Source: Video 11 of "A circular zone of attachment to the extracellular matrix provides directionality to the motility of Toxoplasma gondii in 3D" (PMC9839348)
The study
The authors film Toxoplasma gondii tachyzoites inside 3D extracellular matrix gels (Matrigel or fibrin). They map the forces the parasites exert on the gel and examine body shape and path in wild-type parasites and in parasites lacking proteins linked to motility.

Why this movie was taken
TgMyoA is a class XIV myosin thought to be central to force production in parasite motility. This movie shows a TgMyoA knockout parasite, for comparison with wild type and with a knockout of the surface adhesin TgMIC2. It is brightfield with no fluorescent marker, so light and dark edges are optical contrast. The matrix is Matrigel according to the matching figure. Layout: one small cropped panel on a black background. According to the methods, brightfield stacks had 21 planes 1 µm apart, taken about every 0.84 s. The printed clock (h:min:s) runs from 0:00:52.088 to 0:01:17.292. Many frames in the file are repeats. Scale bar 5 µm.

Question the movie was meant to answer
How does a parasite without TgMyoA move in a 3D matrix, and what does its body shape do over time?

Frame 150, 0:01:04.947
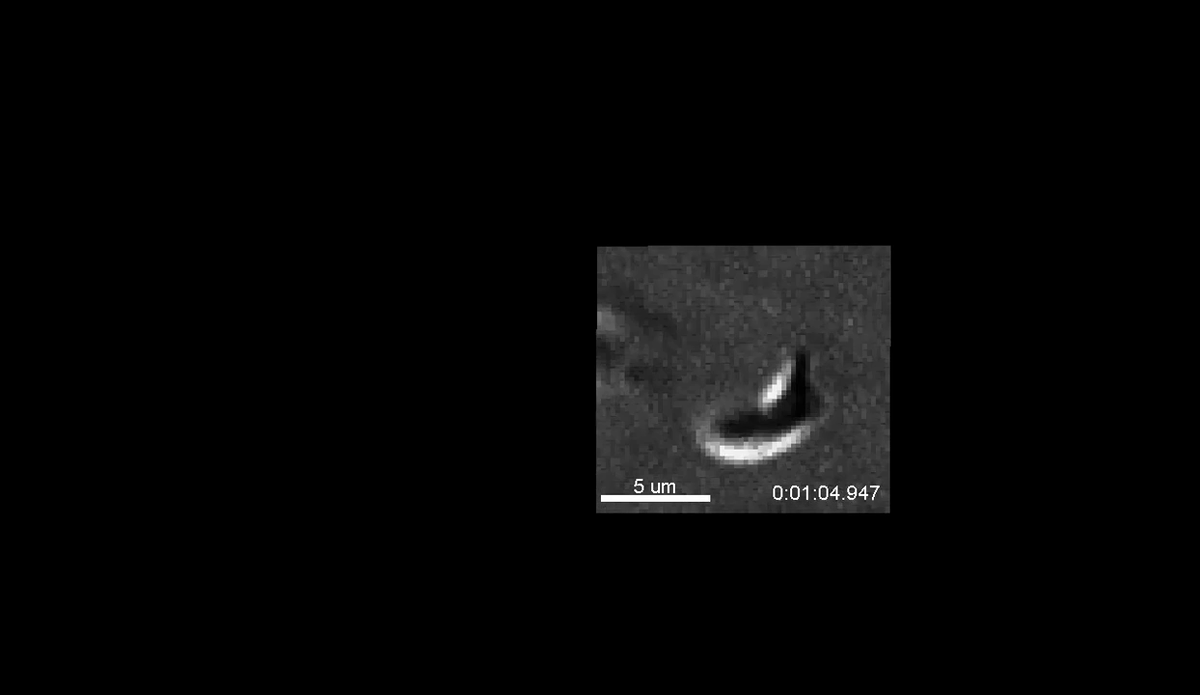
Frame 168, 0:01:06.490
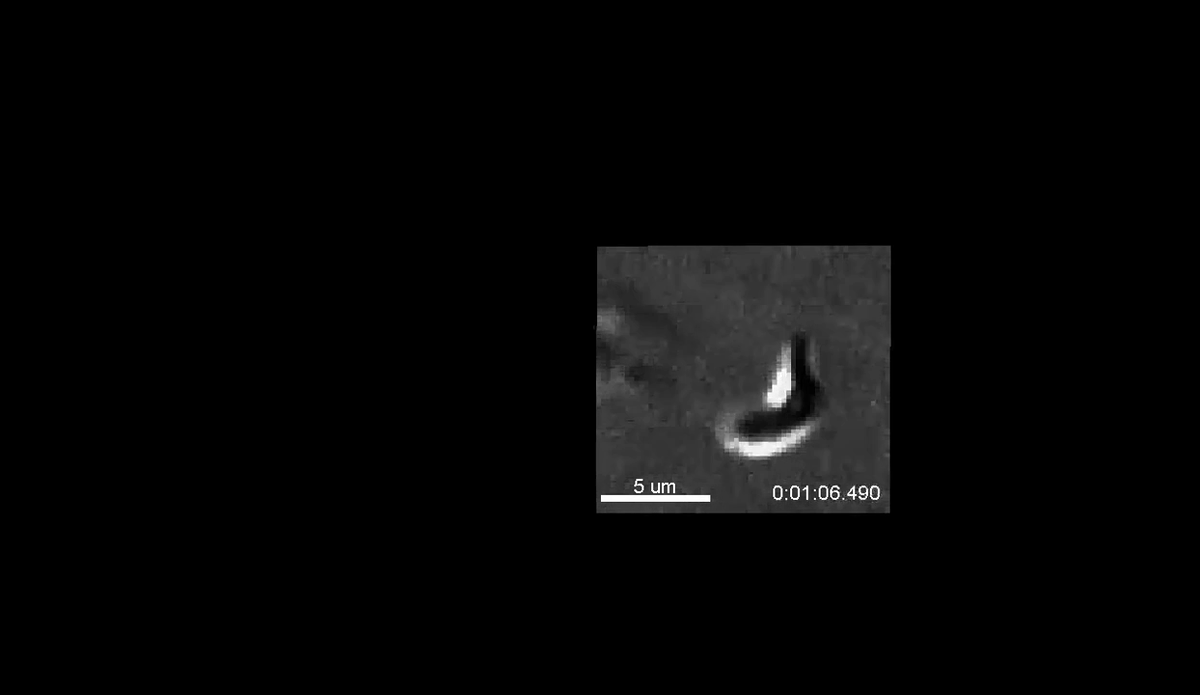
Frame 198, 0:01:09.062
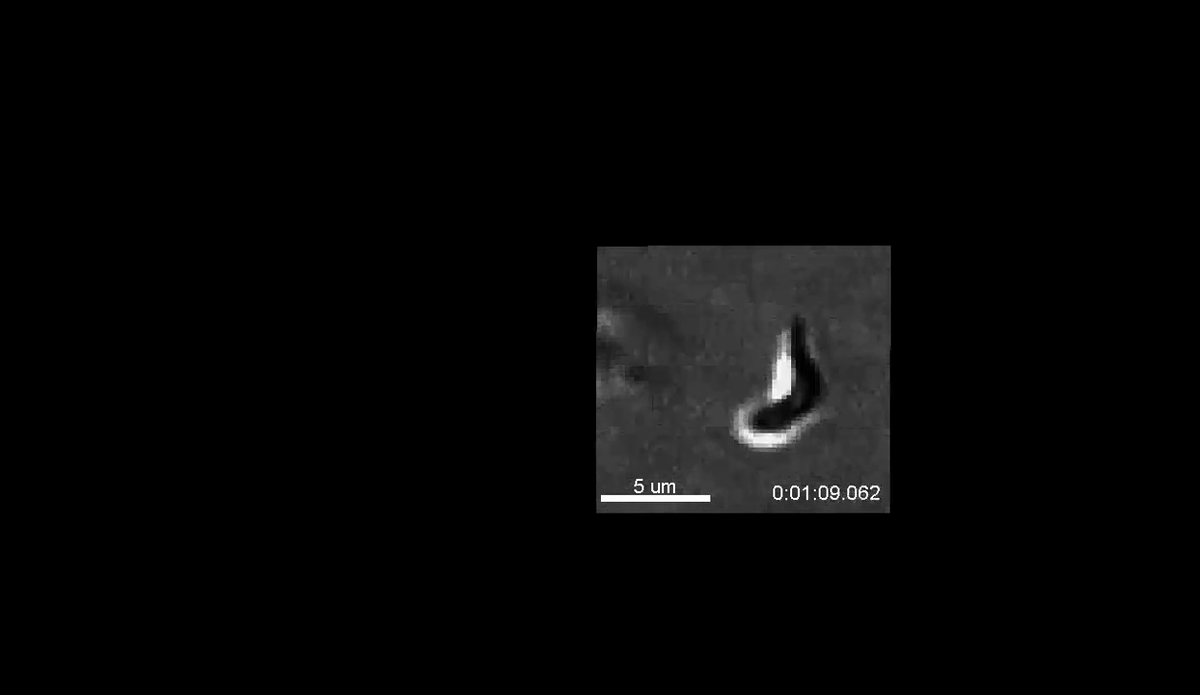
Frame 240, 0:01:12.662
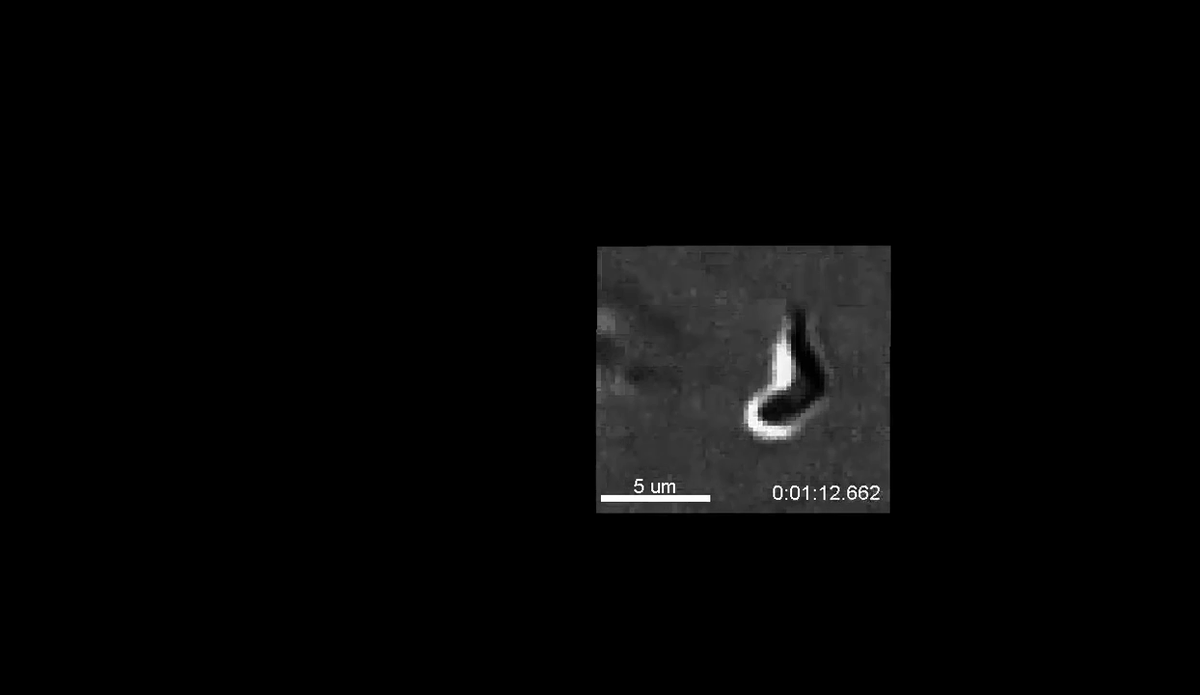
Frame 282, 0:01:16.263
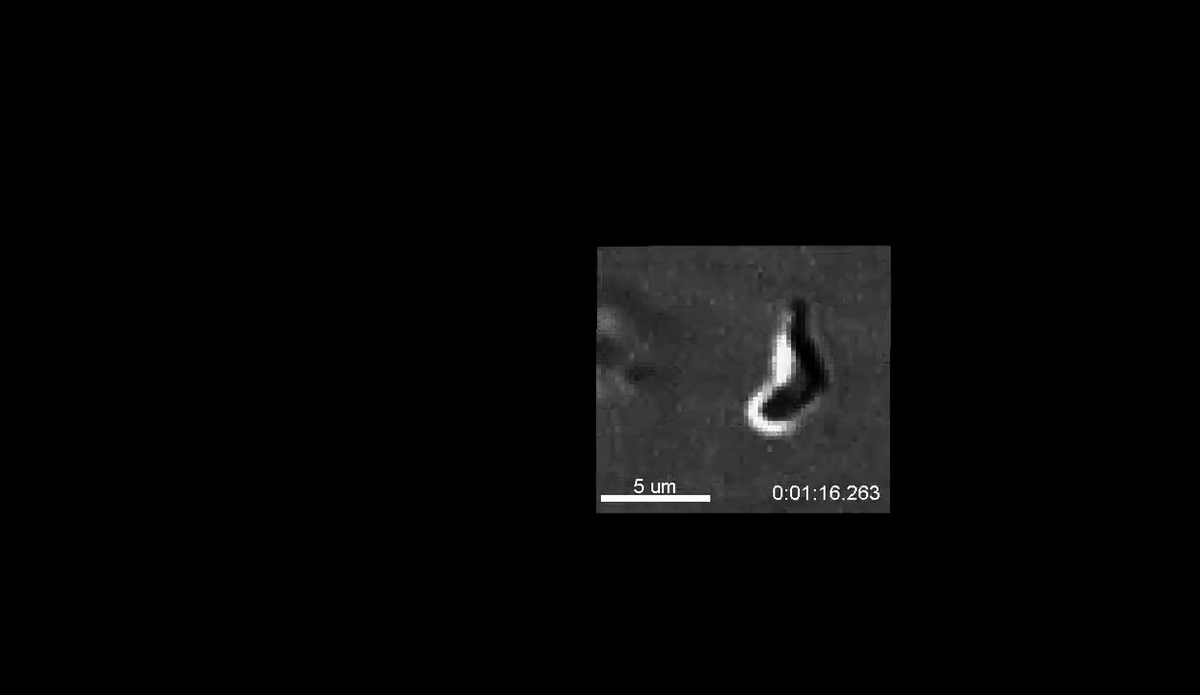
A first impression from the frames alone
The bend notch is nearly fixed in the gel while the parasite moves fast, then travels with the cell as the parasite stalls. Seen: from about 1:05 to 1:09 the notch drifts roughly 0.5-0.6 µm while tip and rear each advance about 1.5 µm or more, so body passes through a nearly gel-fixed point. After about 1:09-1:10 the notch moves about as far as the tip, and the parasite almost stops, then only creeps. The notes record each half but finally favour a single explanation (a body fold). Inference: the reference frame may have switched, with an engaged matrix attachment zone during productive motion that then slips or detaches, so traction fades. If so, a localized gel-fixed attachment can form without MyoA, with MyoA affecting speed or persistence more than formation of the site. Alternatives are a passive gel pore, or a fold whose position depends on how much of the body has turned.

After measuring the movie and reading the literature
Bend holds still in gel, then creeps forward
In one filmed Toxoplasma parasite lacking its main motility myosin, the body slid round a sharp corner that stayed nearly still in the gel for about 6 seconds and then moved with the cell, but the corner began to move about 3 seconds before the front end slowed, and why is untested.

What cannot be tested comes first. No gel marker, z-stack or second TgMyoA-knockout brightfield movie is available, so neither adhesion nor force at the bend can be tested. Everything below is one cell and one turn.

A tachyzoite without TgMyoA makes a right-angled turn in Matrigel. The first reader proposed that the inside corner is fixed in the gel while the cell moves fast and travels with the cell as it stalls, as a grip that engages and slips would do. I tracked the hinge of the dark body in the 32 distinct time points, with a synthetic control.

A gel-fixed corner is seen. From 58.3 to 63.9 s the tip and rear each moved nearly 1 µm and the hinge 0.08 µm. From 63.9 to 67.5 s the hinge still did not advance along the new heading but slid 0.5-0.6 µm sideways. It then advanced at about half the tip's pace, and at 0.6-0.9 of it during the creep after 70 s, depending on the starting frame.

The proposed link to speed is not seen. The corner was stillest when the cell was slow. It began to advance at 67.1 s, about 3 s before the tip slowed at 70.1 s. Two results count against a simple reading. The rear slowed along its old heading at 67.0 s, together with the corner's release; a slipping grip would do this, but so would any corner that moves with the cell. And a second notch definition jumps at 63.4-63.9 s and puts the onset at 64.9 s, so timing after 63.4 s depends on the definition.

The preferred account, inferred, is that the body follows its tip round the corner until the short trailing part stops feeding through and swings in. The outward sideways shift does not fit simple corner cutting. A gel obstacle, or rolling of the cell when rim contrast rises between frames 142 and 166, remains open. Fig. 6A shows the same cell straightened at 86.58 s, so the movie ends mid-turn.

The paper describes the sharp bend, but finds no fixed-point constriction in 18 moving knockouts and no matrix displacement above noise in 16. Wild-type constrictions stayed near one place in 2 of 2 movies opened, by eye. Strong attachment of myoA knockouts is already published. What is left as new is the bend's time course in one cell. 3D tracking of the 18 moving knockouts, with beads beside the bend, would decide.

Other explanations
1. Matrix attachment zone that engages, then slips (first reader; about 10-12%). For: a still corner; rear slowing coincides with release. But that coincidence is partly built in, since a corner that moves with the cell must reduce feeding of the rear. Against: the tip kept full speed for about 3 s after release; the corner is just as still when the cell is slow; the paper saw no fixed-point constriction in 0 of 18 moving knockouts and no matrix displacement above noise (n=16, fibrin). Forces under about 0.72 pN are not excluded.
2. Passive gel pore or obstacle (about 20%). For: fixes a corner without traction. Against: the corner later moves about 1 µm; a soft gel could yield. Untested here.
3. Body rolling or z movement shifting the apparent notch (about 20%, may add to any other). For: rim contrast rises sharply between frames 142 and 166, with the sideways shift, the disagreement of notch definitions and the minimum of 2D length, 6.51 µm at 66.0 s. Against: length varies by only 0.26 µm in all.
4. Tracking artefact for the 58.3-63.4 s still period: under 5%; two definitions and a synthetic control agree.

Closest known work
Nearest, opened: PMC9839348 (the source). Same: in wild type the body passes through a place fixed in the gel; the knockout's sharp bend and stair-like turn are described. Different: a ring constriction, not a one-sided bend. Left as new: a time course showing that the bend of 1 knockout cell is gel-fixed for about 6 s and then advances.
PMC5242020 (opened, passages): myoA knockout moves less in Matrigel but shows strong surface attachment, unlike mlc1 and act1 mutants. Same: attachment without MyoA. Different: bulk assay, no site followed in a cell.
PMC11631758 (opened, passages): actin-flow model of gliding over a stationary adhesive patch. Different: 2D and driven by MyoA.
Seen only in search lists, not opened: PMC4286792, PMC3906025, PMC8033522, PMC12884444. Pavlou 2020 and Tosetti 2019 (substrate-fixed adhesion site in 2D) are known only through the source's Discussion.

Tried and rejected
First contour tracker followed the panel edge in most frames; discarded. Dark-outline chord notch jumps 0.7 µm at 63.4-63.9 s and disagrees with the hinge fit after that; kept as evidence against precision, not averaged away. Bright-patch lower end was lost after about 68.5 s. Hinge fit fails before 57.2 s. 'Fixed only when fast' was rejected by 58.3-63.9 s. My own earlier statement that release came with no drop in speed was too broad: it holds for the tip, not for the rear. My earlier length range of 6.6-6.8 µm is corrected to 6.51-6.77.

